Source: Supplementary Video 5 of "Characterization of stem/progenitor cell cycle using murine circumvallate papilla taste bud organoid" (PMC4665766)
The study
The authors grow three-dimensional organoids in Matrigel from the taste bud-bearing circumvallate papilla of mouse tongue, and use live confocal imaging to study the cell cycle of their stem/progenitor cells.

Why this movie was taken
It shows manual tracking (Imaris) of individual proliferative cells in one untreated organoid from a FUCCI2 transgenic mouse, in late growth (days 9-12). FUCCI2 marks G1/G0 nuclei red (mCherry-hCdt1) and S/G2/M nuclei green (mVenus-hGem), but that fluorescence is not displayed here: the single panel is a 3D box with tracks only. Line colours are not FUCCI colours; by the matching figure's key they give each cell's cycle duration: red under 15 h, green 15-25 h, blue over 25 h. Whole tracks are drawn in both the first and last frames; the coloured balls presumably mark tracked cells at that time point. Z-stacks were taken every 40 min; the printed clock runs from 0 to 62 h. Scale bar 50 µm.

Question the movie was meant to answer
Do proliferative cells change position in the organoid over time, and how do their paths compare between cells with different cycle durations?

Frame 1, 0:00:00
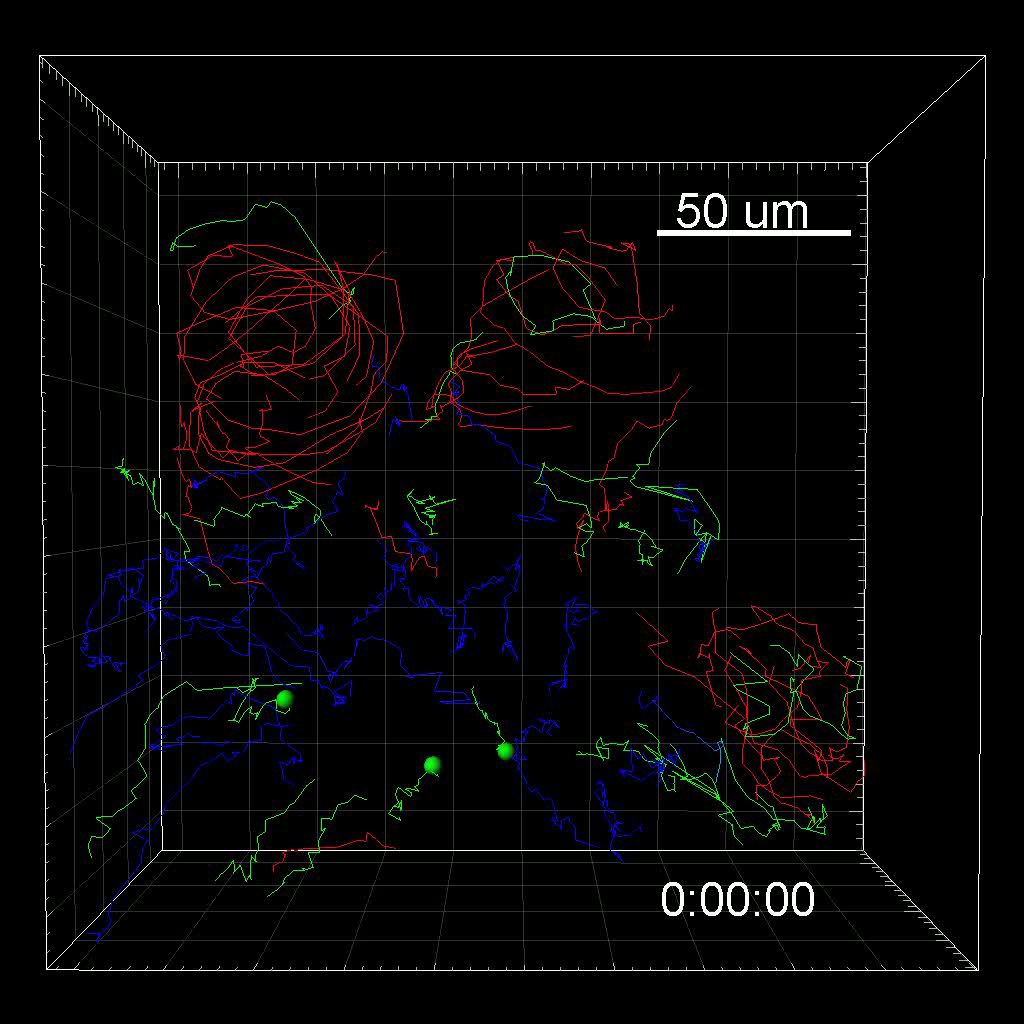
The system is a taste organoid grown from the stem/progenitor cells of mouse circumvallate papilla. In such cultures, progenitors divide to enlarge the epithelium, and some progeny leave the cycle and differentiate, including into taste receptor cells. FUCCI2 reports cycle phase through opposing protein degradation: hCdt1 accumulates in G1/G0, hGem in S/G2/M. Manual tracking adds position, asking whether cycling cells stay put or travel, and whether movement varies with cycle length.

At the start, on about day 9, only three tracked cells are marked, all in the 15-25 h class and spaced apart, so most tracked cycles probably begin later. Because whole tracks are drawn here, the paths preview the recording rather than movement already made. Cells with cycles under 15 h mostly follow wide, sweeping loops, some about 50 µm across, concentrated in three regions. Cells taking over 25 h mostly make jagged paths with small back-and-forth steps, though several still travel far. The intermediate class does both. The nested loops suggest neighbours circling together, probably a local collective rotation; whole-organoid drift alone would not readily produce such different paths.

This movie draws no tissue outline, but the companion FUCCI2 recording of the same organoid shows one: the three looped regions coincide with three rounded buds on its margin, while the long-cycle paths lie mostly over its main body.

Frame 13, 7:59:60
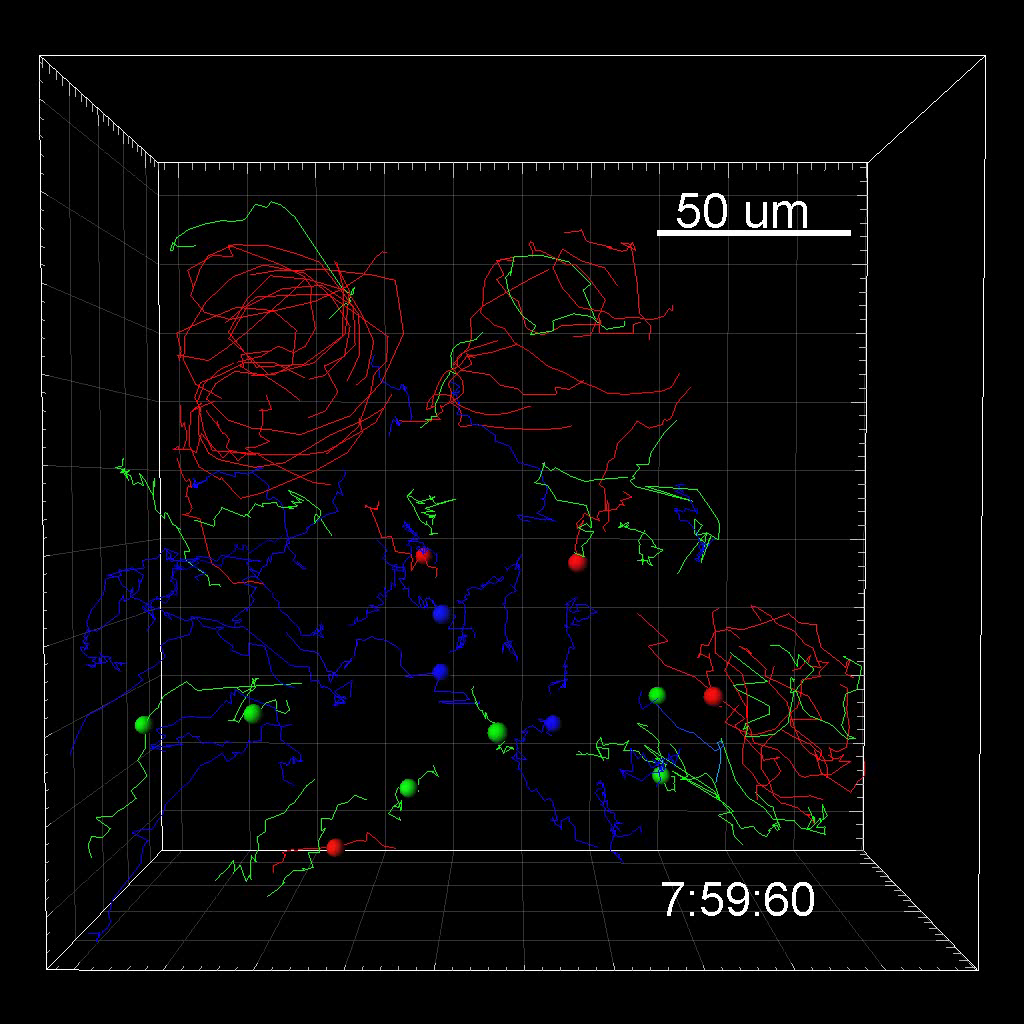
Over these eight hours the tracked progenitors mostly shift locally, and none completes a loop. Thirteen are now marked, spanning all three classes, but a new marker means tracking has begun, not necessarily a division seen here. The three original cells have moved only about 5-10 µm in projection, and one long-cycle cell reverses direction. A short-cycle cell drifts steadily, about 15 µm in over five hours. The fastest clear run belongs to a 15-25 h cell, which covers roughly 25 µm in 80 minutes and then slows, so cycle length does not set speed at this stage.

Many cells shift toward the same flank, so tissue growth or drift may contribute, but their unequal distances imply local movement too, probably neighbours pushing as they divide or active crawling. The two largest groups of loops, on the opposite side from most marked cells, hold no tracked cell yet, so whether those regions are already rotating cannot be judged.

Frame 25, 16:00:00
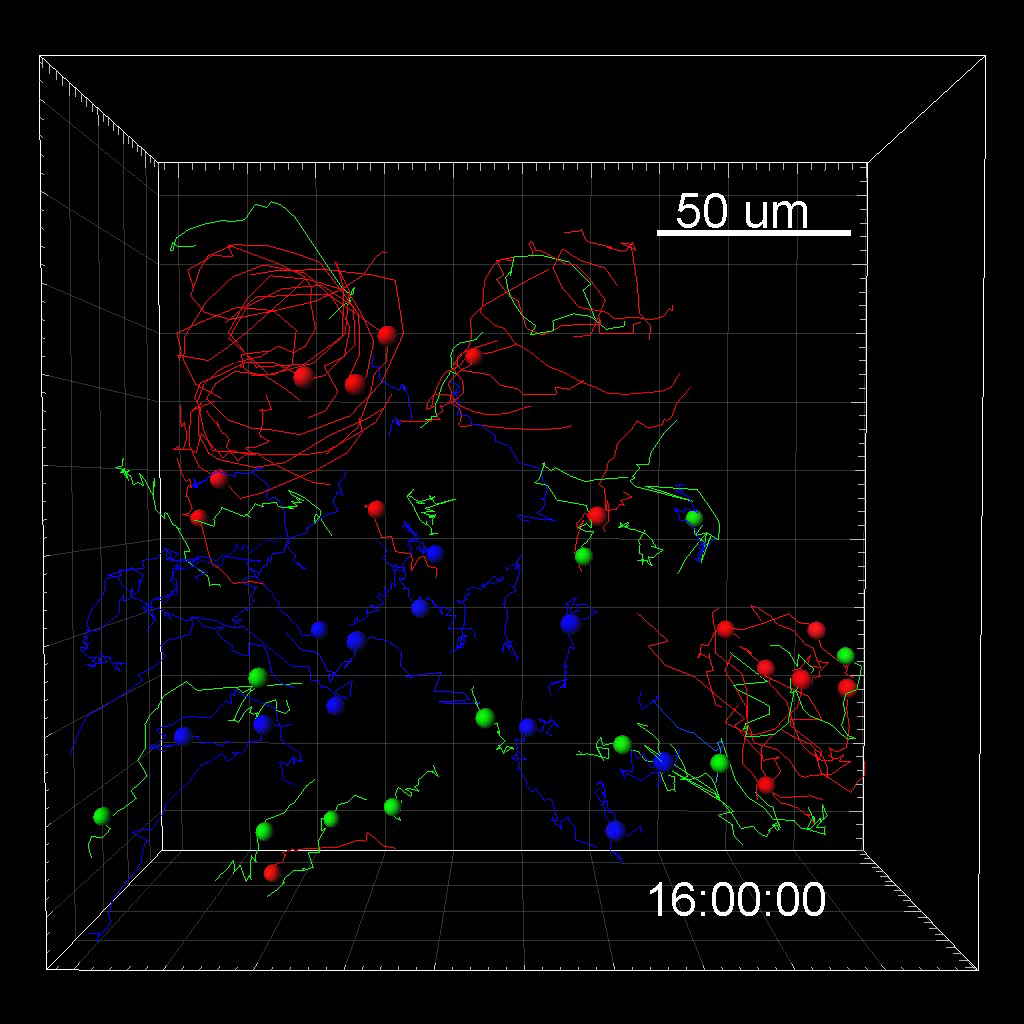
The progenitors that cycle in under 15 h are now seen circulating within one of the looped regions. Between 12:00 and 16:00 one climbs about 35 µm along one side of the loop nest, while another stays nearly still and then descends about 20 µm along the opposite side. Such opposed motion is hard to explain by uniform drift and supports local rotation, although no circuit is complete. Coordinated crawling against the matrix probably drives it, as in other rotating epithelial spheroids.

In the cluster on the opposite flank, two short-cycle cells converge until their markers overlap at 8:00, then part and end about 40 µm apart, so motion there is less orderly.

Long-cycle progenitors travel less: three followed throughout shift roughly 6-23 µm in eight hours. One 15-25 h cell moves steadily for about 25 µm. Mobility is starting to differ by cycle class, but location may explain this as well as cycle length. The rise to 37 markers reflects tracking as well as any proliferation.

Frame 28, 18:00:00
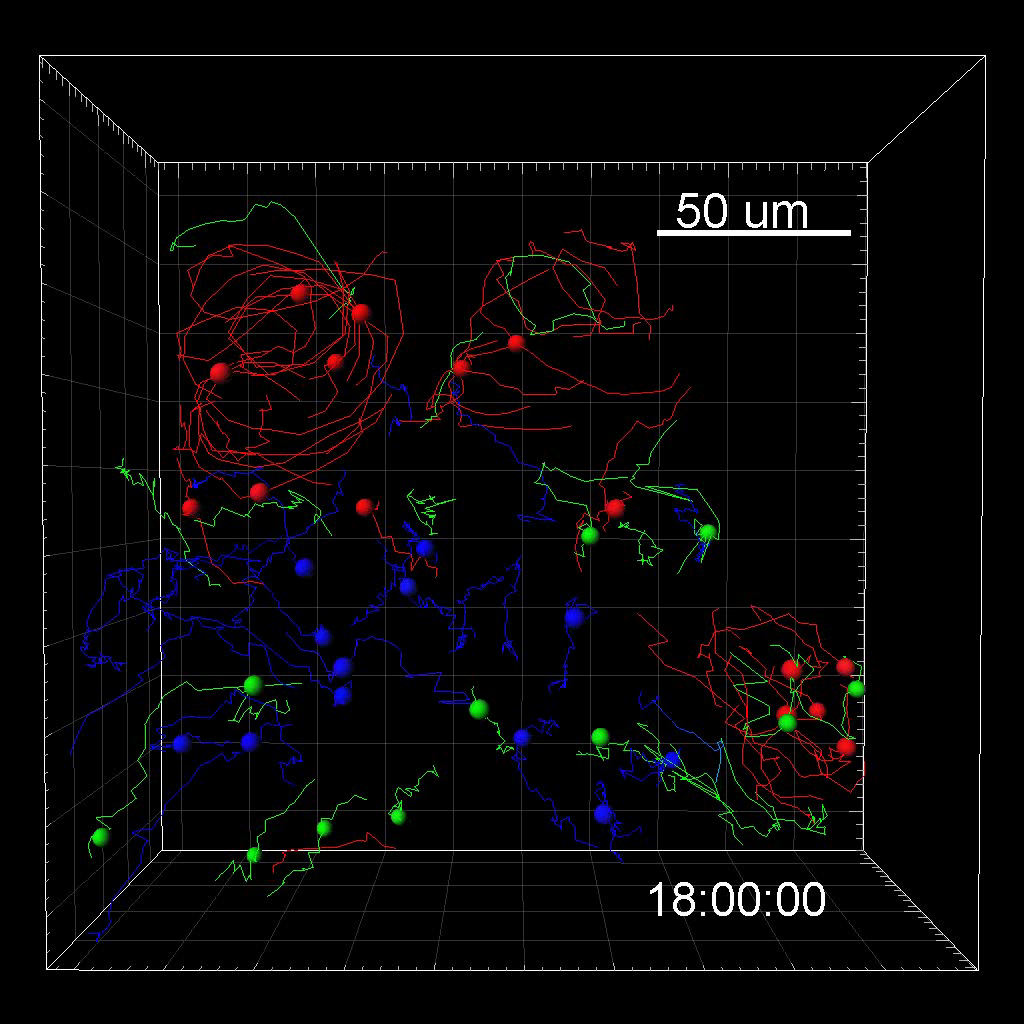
Rotation in the loop nest now involves several short-cycle progenitors moving in one counterclockwise sense. Two ascend its flank, covering about 20-25 µm in two hours, and the leader turns across the top. A third marker gives way to two about 10 µm apart by 16:40, consistent with division. One presumed daughter sweeps toward the descending side and the other toward the ascending side, leaving them about 30 µm apart. Each joins the local flow, suggesting that division does not stop the circulation; adhesion and coordinated crawling probably carry daughters along. In the neighbouring looped region a second short-cycle marker appears by 18:00, about 15 µm from one that carries on undisturbed, so tracking has probably just begun on a neighbour.

In the opposite cluster, most cells shift the same way by about 8-15 µm, with no clear return stream, so drift or growth could explain this movement. Some markers there disappear, but tracking's end cannot by itself distinguish division from cell loss. Long-cycle progenitors move only about 2-8 µm, strengthening the mobility difference, though still confounded with location.

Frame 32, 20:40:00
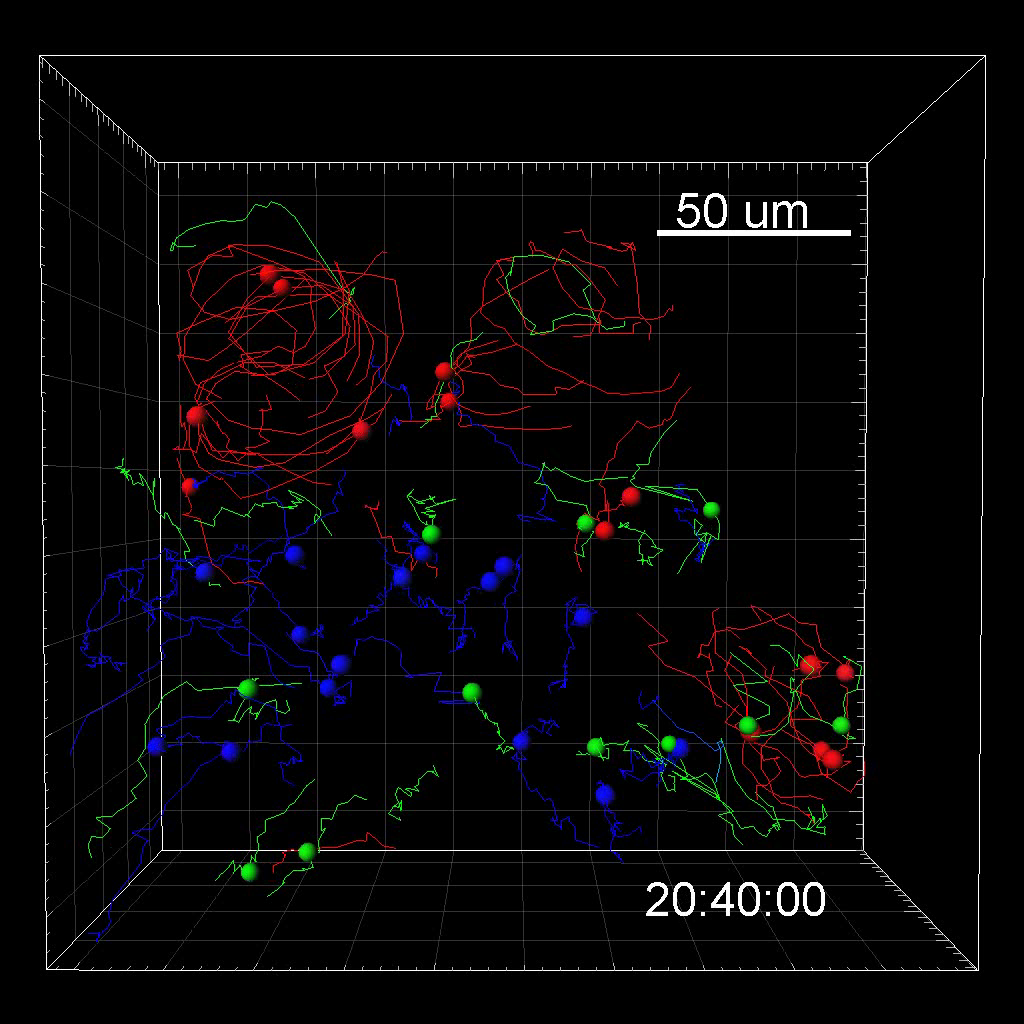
The short-cycle progenitors in the loop nest now move on every side of the loop in one counterclockwise sense, strong evidence for a collective rotation rather than drift. Two climb the ascending flank and cross the top, covering roughly 28-37 µm in 2 h 40 min. Another runs about 32 µm along the bottom and turns upward, while one on the descending side slows after about 15 µm. Coordinated crawling by adherent neighbours probably sustains this flow.

In the neighbouring region, two short-cycle cells follow one another down a shared path. In the opposite cluster, motion rightward near the top, downward on the outer flank and leftward below hints at slow clockwise circulation, weakening the earlier drift explanation.

Long-cycle progenitors shift only 1-7 µm, but a short-cycle cell beside the nest is similarly slow, so location matters too. By 20:40 one short-cycle marker becomes a pair, consistent with division. A second long-cycle marker also appears about 5 µm from another, but the first track is only two hours old and continues, so the second is probably a newly tracked neighbour.

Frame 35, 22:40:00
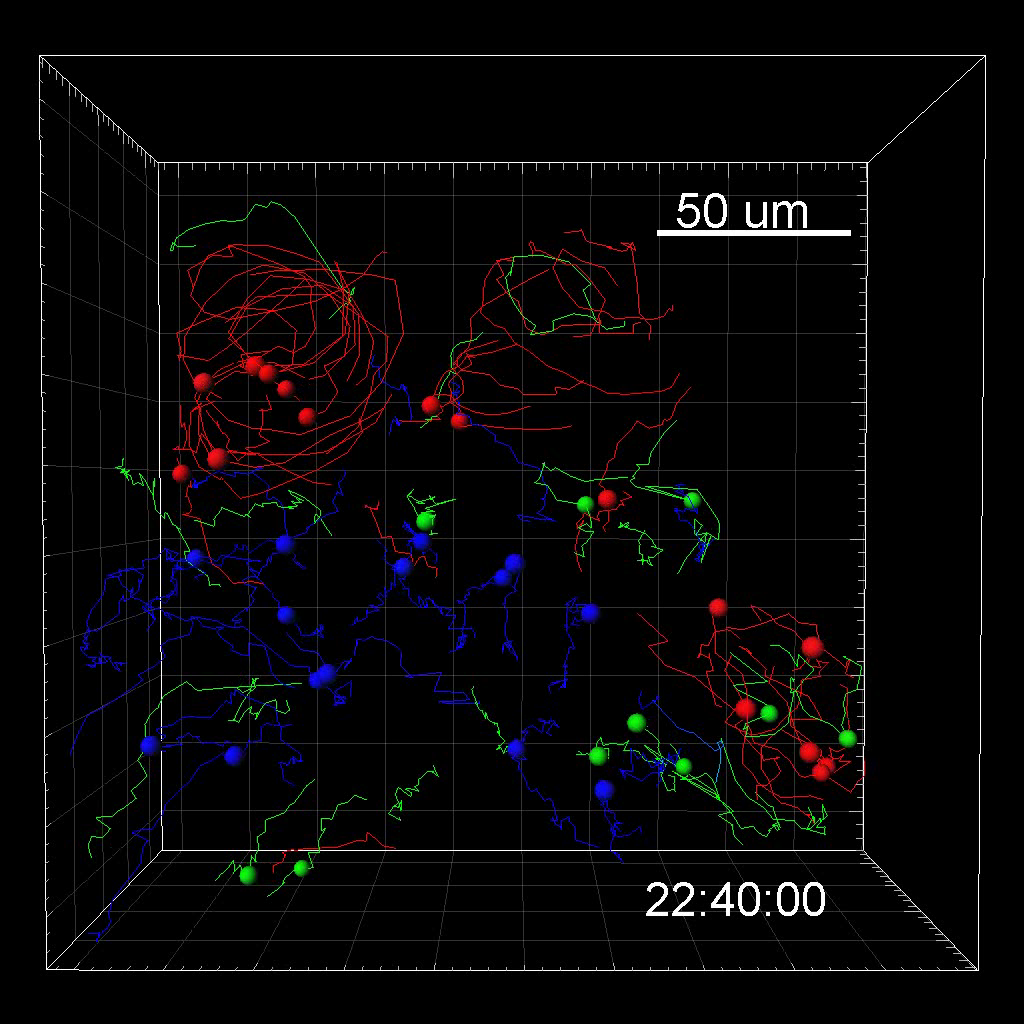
The short-cycle progenitors continue their counterclockwise rotation in the loop nest: cells that had crossed the top turn down the descending flank, and one below them advances about 12 µm toward the bottom. Flow is uneven, since the ascending cell barely advances by 21:20. Markers rise from five to seven, with four strung across the interior by 22:40, but crowding obscures their parentage.

The opposite cluster moves more slowly, about 4-7 µm. Some cells still fit the earlier clockwise drift, but others oppose it, and no net turning remains over these two hours. A third marker appears beside two lower ones by 21:20; because both earlier tracks continue, it probably reflects new tracking rather than their division.

By 22:00 one 15-25 h progenitor is also replaced by two, which separate to about 16 µm, probably as neighbours rearrange. An adjacent long-cycle pair stays about 5 µm apart. Another 15-25 h cell runs about 14 µm in 40 minutes, then returns nearly as far; this may be a real reversal or a manual tracking error. Long-cycle cells shift only 1-6 µm.

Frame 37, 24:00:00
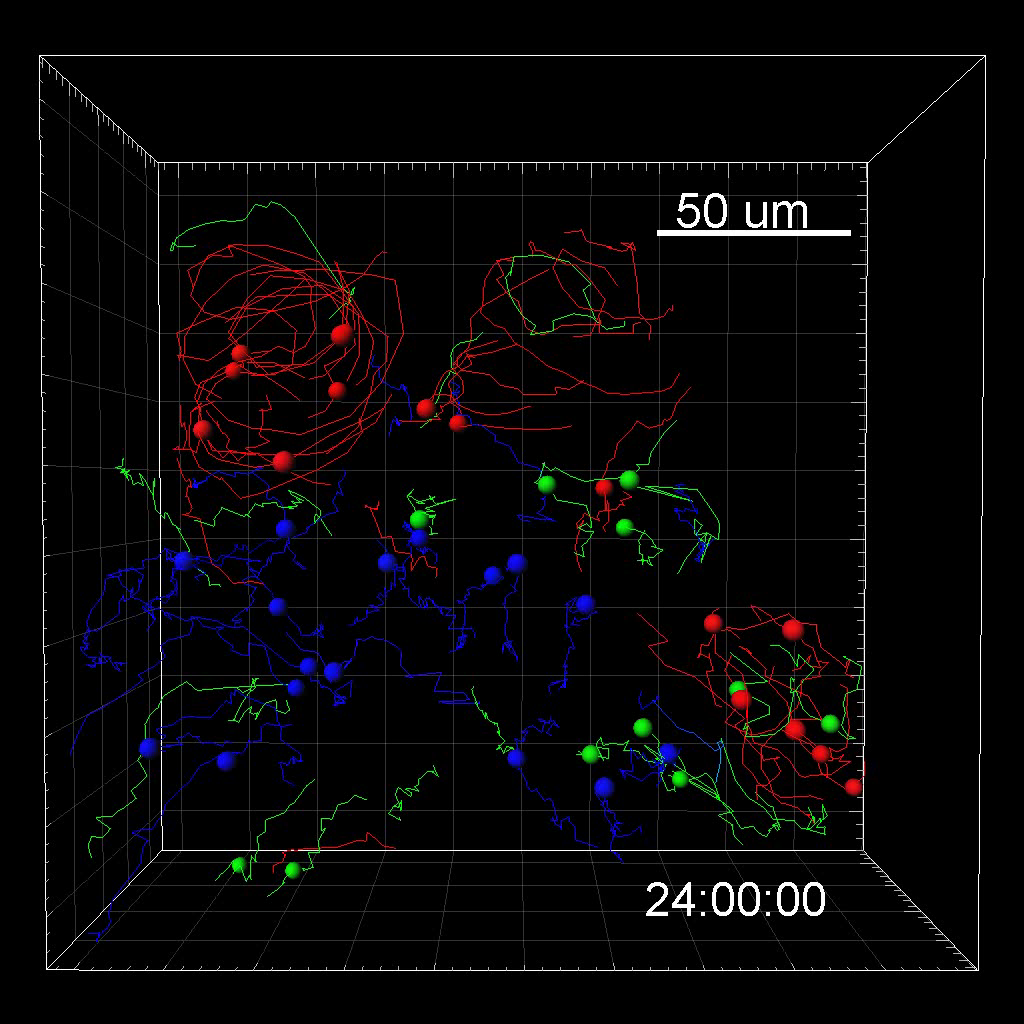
The short-cycle progenitors keep circulating counterclockwise in the loop nest, now with a full set of directions visible at once. One descends its flank by about 12 µm, another sweeps about 17 µm along the bottom, and a third climbs about 10 µm. Two interior cells near the upper part of the nest shift about 7-8 µm leftward after 23:20, as the same rotation predicts. Crowded markers there briefly rise to four, consistent with division, but parentage is unclear.

In the opposite cluster, most cells move upward and leftward by about 3-8 µm, including outer cells, while one lower cell moves about 9 µm outward. Beyond the shared shift, this pattern is a slow counterclockwise turn, opposite to the earlier clockwise one and several times slower than the nest's rotation.

Long-cycle cells mostly shift 1-4 µm. By 24:00 a second marker lies about 6 µm from one of them; division or newly begun tracking would explain it. The 15-25 h cell that reversed earlier runs back again, about 15 µm in 40 minutes, so tracking error remains possible.

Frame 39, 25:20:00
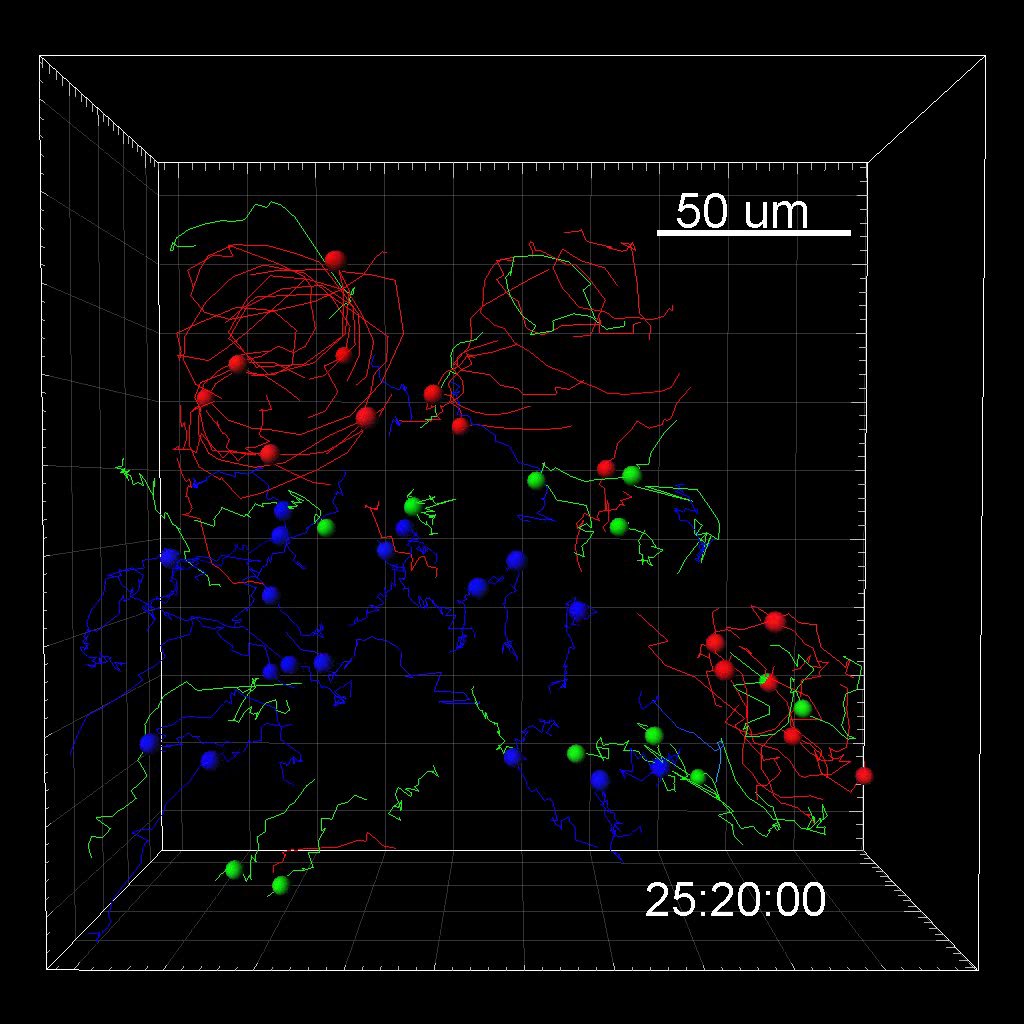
The short-cycle progenitors keep rotating counterclockwise in the loop nest, now with clear unevenness. One climbs about 20 µm to the top, another runs about 24 µm along the bottom and up the ascending side, and a third speeds up as it turns from descent into the bottom sweep. Two cells on the descending side separate from about 5 to 12 µm because one follows the flow while the other barely moves. They are probably sliding past each other at different radii or depths, so the nest is not turning as a rigid block.

In the opposite cluster, most cells shift up and inward by about 4-14 µm, while one on the upper inner flank moves down about 5 µm. Part of this is a shared shift; the remainder is again a weak counterclockwise turn.

By 24:40 a second long-cycle marker appears about 4 µm from one that carries on, so a newly tracked neighbour is as likely as a division; the two remain within about 7 µm. Another close long-cycle pair separates to about 12 µm, mainly because one moves. Most other long-cycle cells shift only 1-5 µm, so neighbours seem to disperse more slowly here than in the rotating nest.

